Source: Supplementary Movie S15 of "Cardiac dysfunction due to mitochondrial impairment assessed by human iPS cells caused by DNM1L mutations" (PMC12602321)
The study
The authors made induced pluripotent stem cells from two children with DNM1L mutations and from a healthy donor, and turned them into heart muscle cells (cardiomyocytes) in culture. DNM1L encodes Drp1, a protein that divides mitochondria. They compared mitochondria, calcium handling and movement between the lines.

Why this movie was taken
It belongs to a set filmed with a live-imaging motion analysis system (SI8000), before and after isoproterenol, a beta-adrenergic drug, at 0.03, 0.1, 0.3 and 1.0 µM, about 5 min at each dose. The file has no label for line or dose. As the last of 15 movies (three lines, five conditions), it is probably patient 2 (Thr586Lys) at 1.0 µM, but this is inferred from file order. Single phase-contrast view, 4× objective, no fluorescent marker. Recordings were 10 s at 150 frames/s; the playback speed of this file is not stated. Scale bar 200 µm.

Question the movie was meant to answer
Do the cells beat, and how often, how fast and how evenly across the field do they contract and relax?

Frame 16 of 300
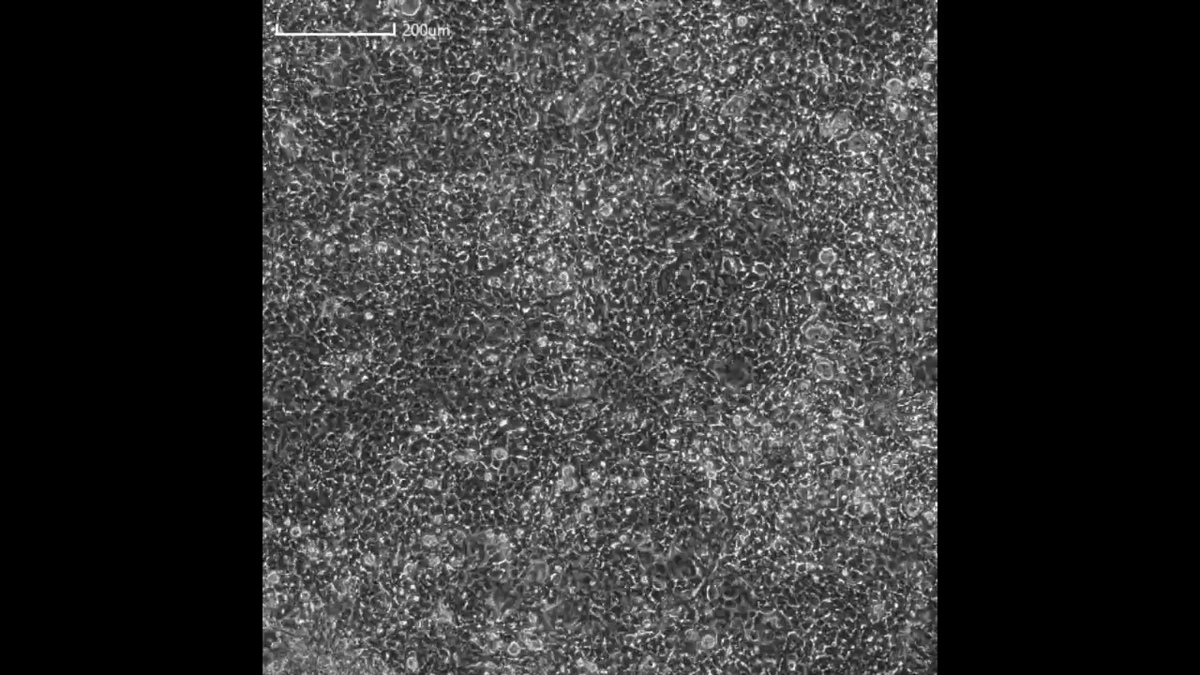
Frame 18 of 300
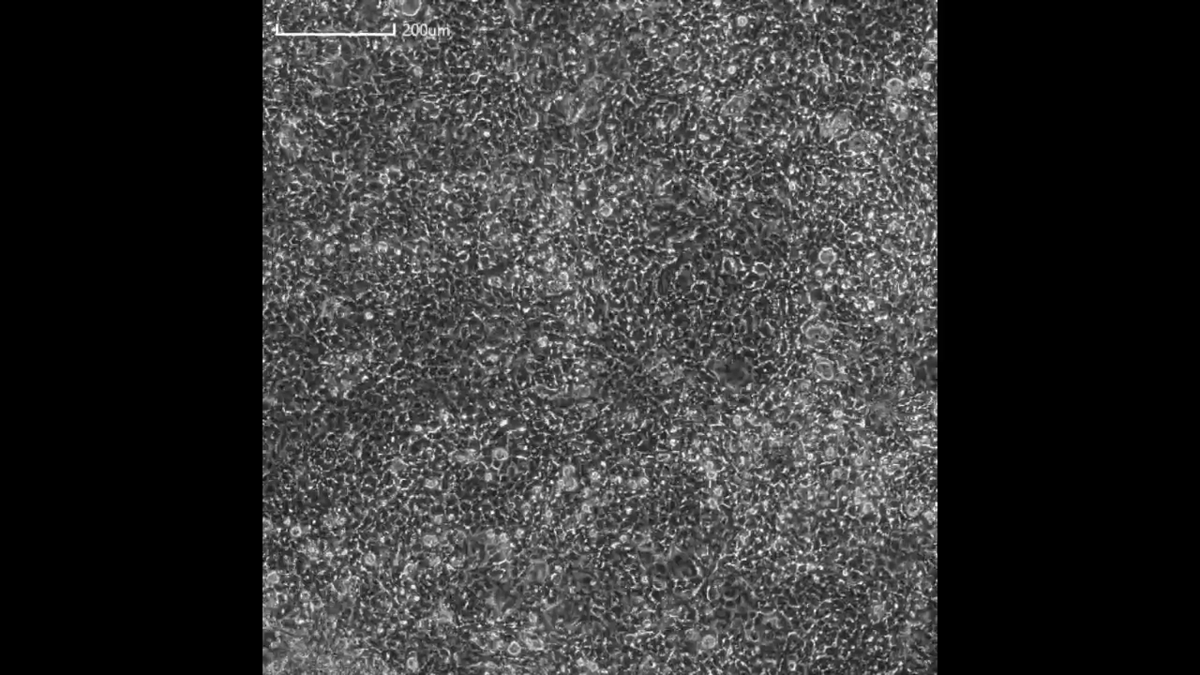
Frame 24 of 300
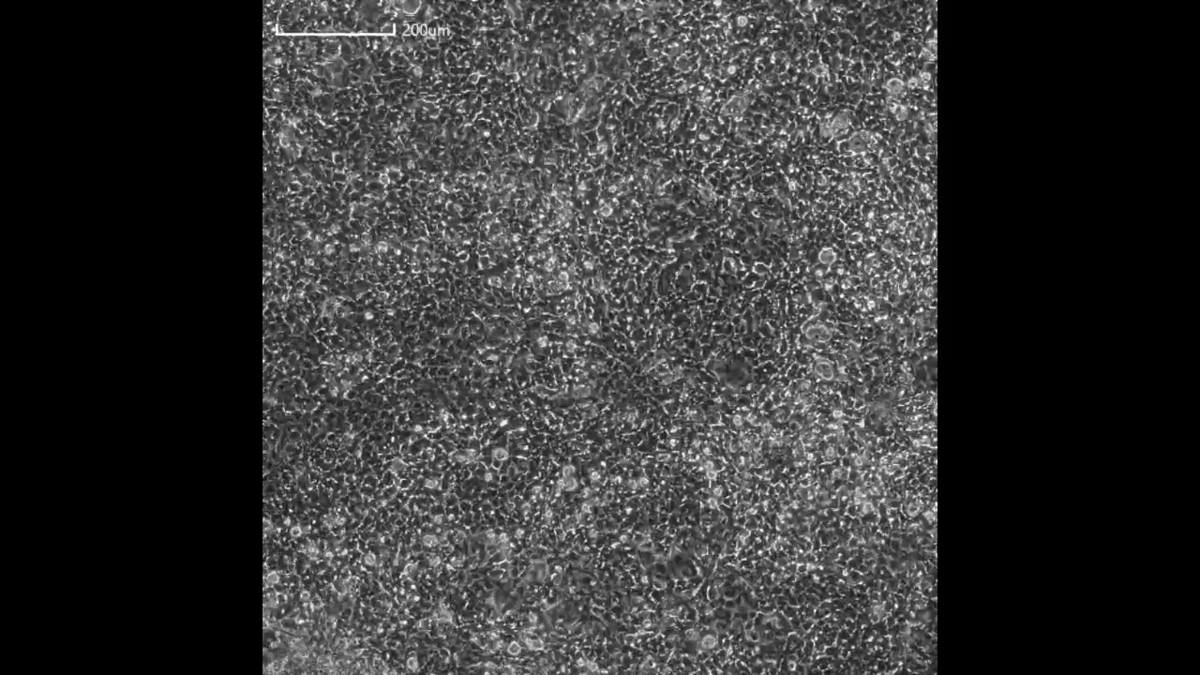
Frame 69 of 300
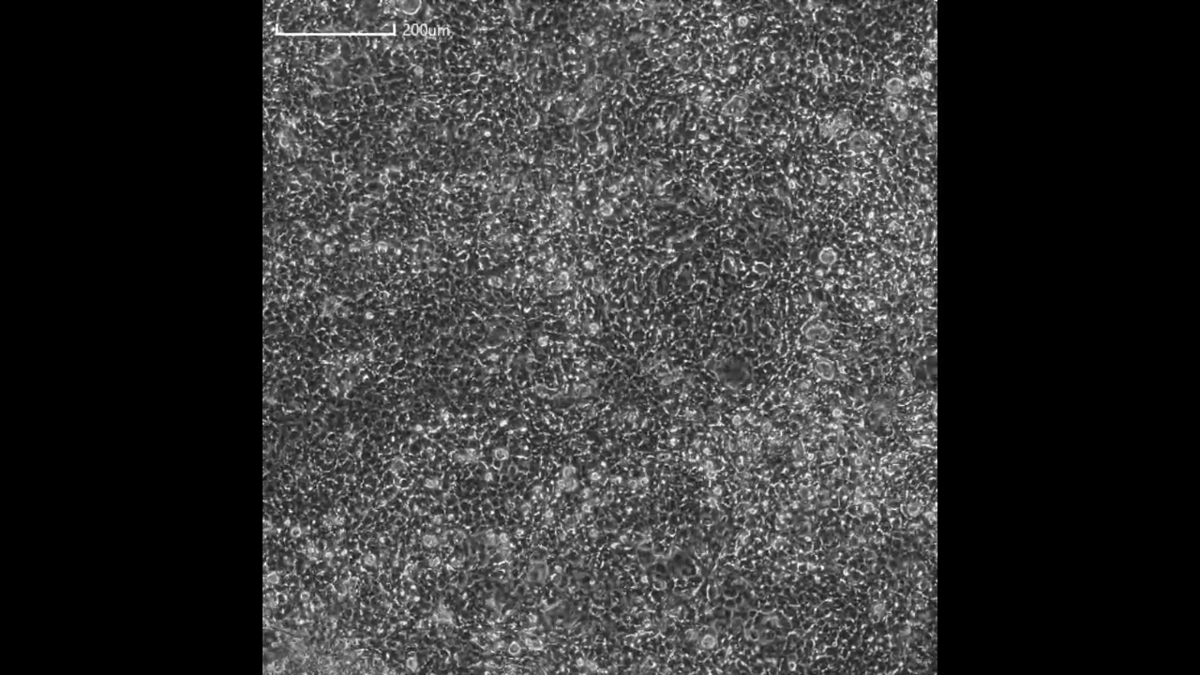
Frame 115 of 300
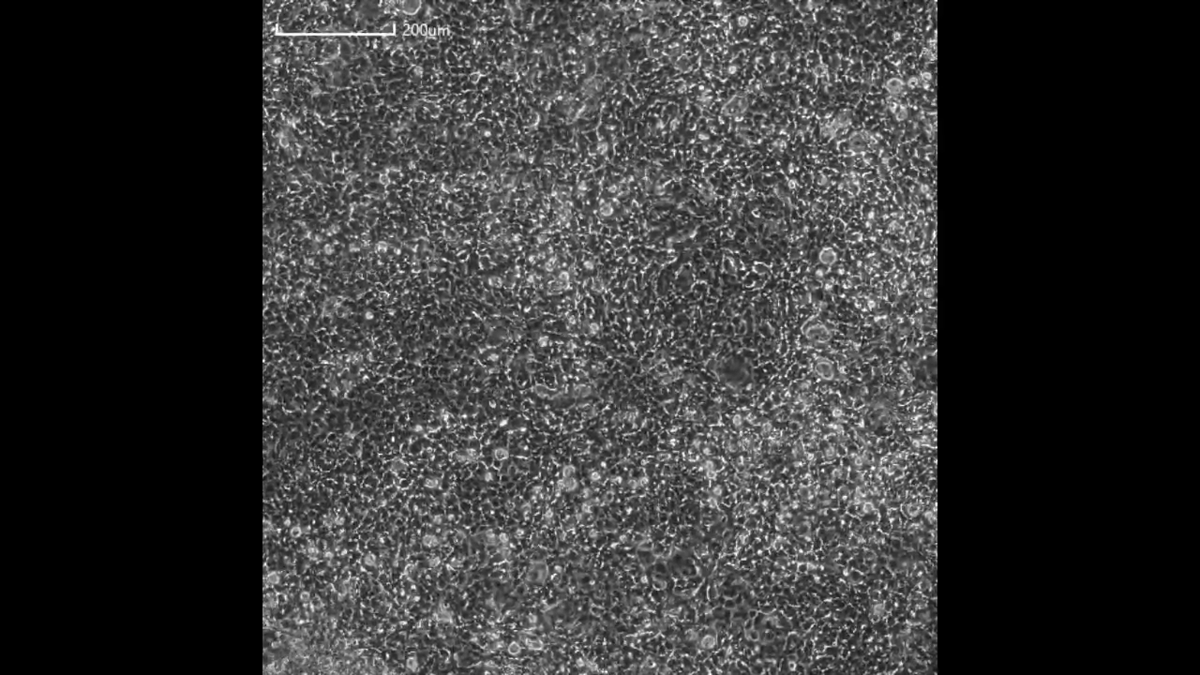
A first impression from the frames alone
Each beat has two successive patterns of pull, and about a third of regions reverse direction while overall displacement stays near its peak. The tracking in the notes shows one displacement pattern just after onset. A second pattern replaces it a few frames later, while typical displacement stays near 0.6 µm, and this repeats from beat to beat. Known: iPSC-cardiomyocyte sheets on rigid dishes show multiphasic motion despite identical action potentials (PMC9299844). Inference: some cells shorten first and are then pulled back by neighbours that keep tension longer, so the sheet stores and redistributes work that average displacement does not show. If cells in a Drp1-mutant sheet differ in energy supply or calcium decay, the fraction that reverses could be a more sensitive readout than beat rate or mean speed. Nothing here shows that the mutation causes it.

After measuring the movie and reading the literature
Half of a beating sheet reverses mid-beat
In this heart-cell sheet, probably from patient 2, patches that shorten first are stretched past their resting length about a tenth of a second later as other patches shorten, so in this recording the second burst of movement is mostly a change of direction rather than relaxation; this kind of motion is already known for such cells on rigid dishes.

First, what could not be tested: no calcium, voltage, force or soft-gel data exist for this field, so cause is inferred; and six movies are only three wells.

A heart-cell sheet fixed to a rigid plate cannot shorten as a whole, so some patches shorten only if others lengthen. The first reader proposed that the winners change within each beat. In S15 they do: in 10 of 11 scored beats about half the regions point opposite to their first direction while displacement is still above 85% of peak. The exception is the first beat, frozen by compression. A third have reversed six frames after rest and half by seven. The same regions reverse each time: 293 of 576 in 6 of 6 beats. Separate pixel sets agree at 0.98 and block size does not matter, so it is not a tracking artefact.

Strain shows the exchange. Early patches shorten 1%, then stretch 0.35% beyond rest while others shorten 0.9%. Timing does not sweep across the field, which argues against slow conduction. S11 shows the same cells, before drug if file order holds, with reversal in 3 of 3 beats in matching places (81% against 56% by chance). The layout is therefore the tissue's, not isoproterenol's.

Is it disease? Not shown. Controls give 0 of 22 beats, but patient 1 also gives 0 of 15. Amplitude-matched, control S5 (0.35) exceeds patient 1 S6 (0.28). The donor is not isogenic, and commercial lines show about 46% multi-peaked squares. 'Keeps tension longer' and 'stores work' are untested.

PMC9299844, which I opened, already holds the phenomenon and essentially the mechanism: fixed multiphasic regions on rigid dishes despite identical action potentials, and a model of early shorteners stretched by neighbours. PMC7511828 shows with this instrument that motion direction alters speed readouts. So this is a new case of a known kind.

What remains new is narrow. The paper plots unsigned speed and calls the second peak maximum relaxation speed. In S15 and S10, both probably at 1.0 µM, net return at that peak is about zero (-0.09 and 0.09 of path; 21 of 21 beats below 0.5), against 0 of 22 in control. Against generalising: S11 gives true return in 2 of 3 beats and S6 is intermediate. The published relaxation measure may thus mix reversal with relaxation in some patient recordings; that is inference from 30 frames/s video, and the 48 fields per line could settle it.

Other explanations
1. Compression, focus or tracking artefact: under 3%. Against: independent pixel sets agree at 0.98; error falls on warping; block size does not matter; repeats in S11. For: the first beat is corrupted (which hides reversal) and 39-48% of image change is unexplained.

2. Slow conduction or late electrical activation of late patches: about 10%. Against: time of maximum shortening fits a plane with R2 0.06; both kinds form several separate patches; about 150 ms over 1 mm needs under 1 cm/s, whereas 0.19-0.23 m/s is quoted for a similar paced sheet. For: late patches hardly shorten at first, the largest late patch is 103 blocks, and voltage was not recorded in this field. The paper's field-potential durations do not differ between lines, but give no regional map.

3. Drift or pull from outside the field: about 5% as sole cause. Early-late correlation stays -0.34 after removing the mean (S15). In S11 the late rigid part is 0.75 and demeaned correlation +0.25, so outside pull probably contributes there.

4. Elastic or inertial rebound: under 5%. Other patches shorten by 0.9% at that time; such motion is overdamped (established knowledge).

5. Isoproterenol effect: unlikely; S11, probably before drug, shows it.

6. A DNM1L effect: about 10%. For: strict reversal in 13 of 14 patient 2 beats and 0 of 22 control beats; calcium T50 is longer in both patient lines. Against: patient 1 is 0 of 15 beats; beats are not replicates, with one well per line; amplitude-matched reversal reaches 0.35 in control S5, above 0.28 in patient S6; commercial healthy lines have about 46% multi-peaked squares; the donor is not isogenic.

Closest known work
PMC9299844 (opened, passages) is nearest. Same: hiPSC-cardiomyocyte monolayers on rigid surfaces show regional, beat-to-beat constant multiphasic contraction; 54±15% of squares single-peaked at the start, so about 46% multi-peaked; uniform action potentials; a model in which neighbours stretch early shorteners; isoprenaline does not change the profile. Different: commercial lines, peak counts rather than signed displacement or strain; no patient comparison in the passages read.

PMC7511828 (opened, passages). Same: SI8000 motion vectors; mechanical order not following electrical order; passive stretch of a central region proposed; motion direction alters speed readouts. Different: one commercial line, pacing.

PMC12602321, the source (opened): same recordings, scalar measures only.

Search entries only, not opened: PMC12141862, PMC12911109, PMC5783844; their openings did not report this.

Left as new: signed measurement of overshoot past rest in this dataset, and that in two of these movies the second speed peak is not net relaxation.

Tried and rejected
Rejected as cause in S15: compression, focus, block size, whole-field drift, and a travelling wave. Rejected as claims: a clean line difference (amplitude-matched control S5 reaches 0.35 against 0.28 in S6); 'in the patient sheets the second peak is reversal', because S11 fails in 2 of 3 beats and S6 is intermediate; counting movies of the same cells as independent (S11/S15 and S1/S5; S6/S10). Left out: two tiny S6 'onsets' and one S6 beat near the start that never returns, and further beats where onset detection or compression failed, so beat totals are of scored beats only.

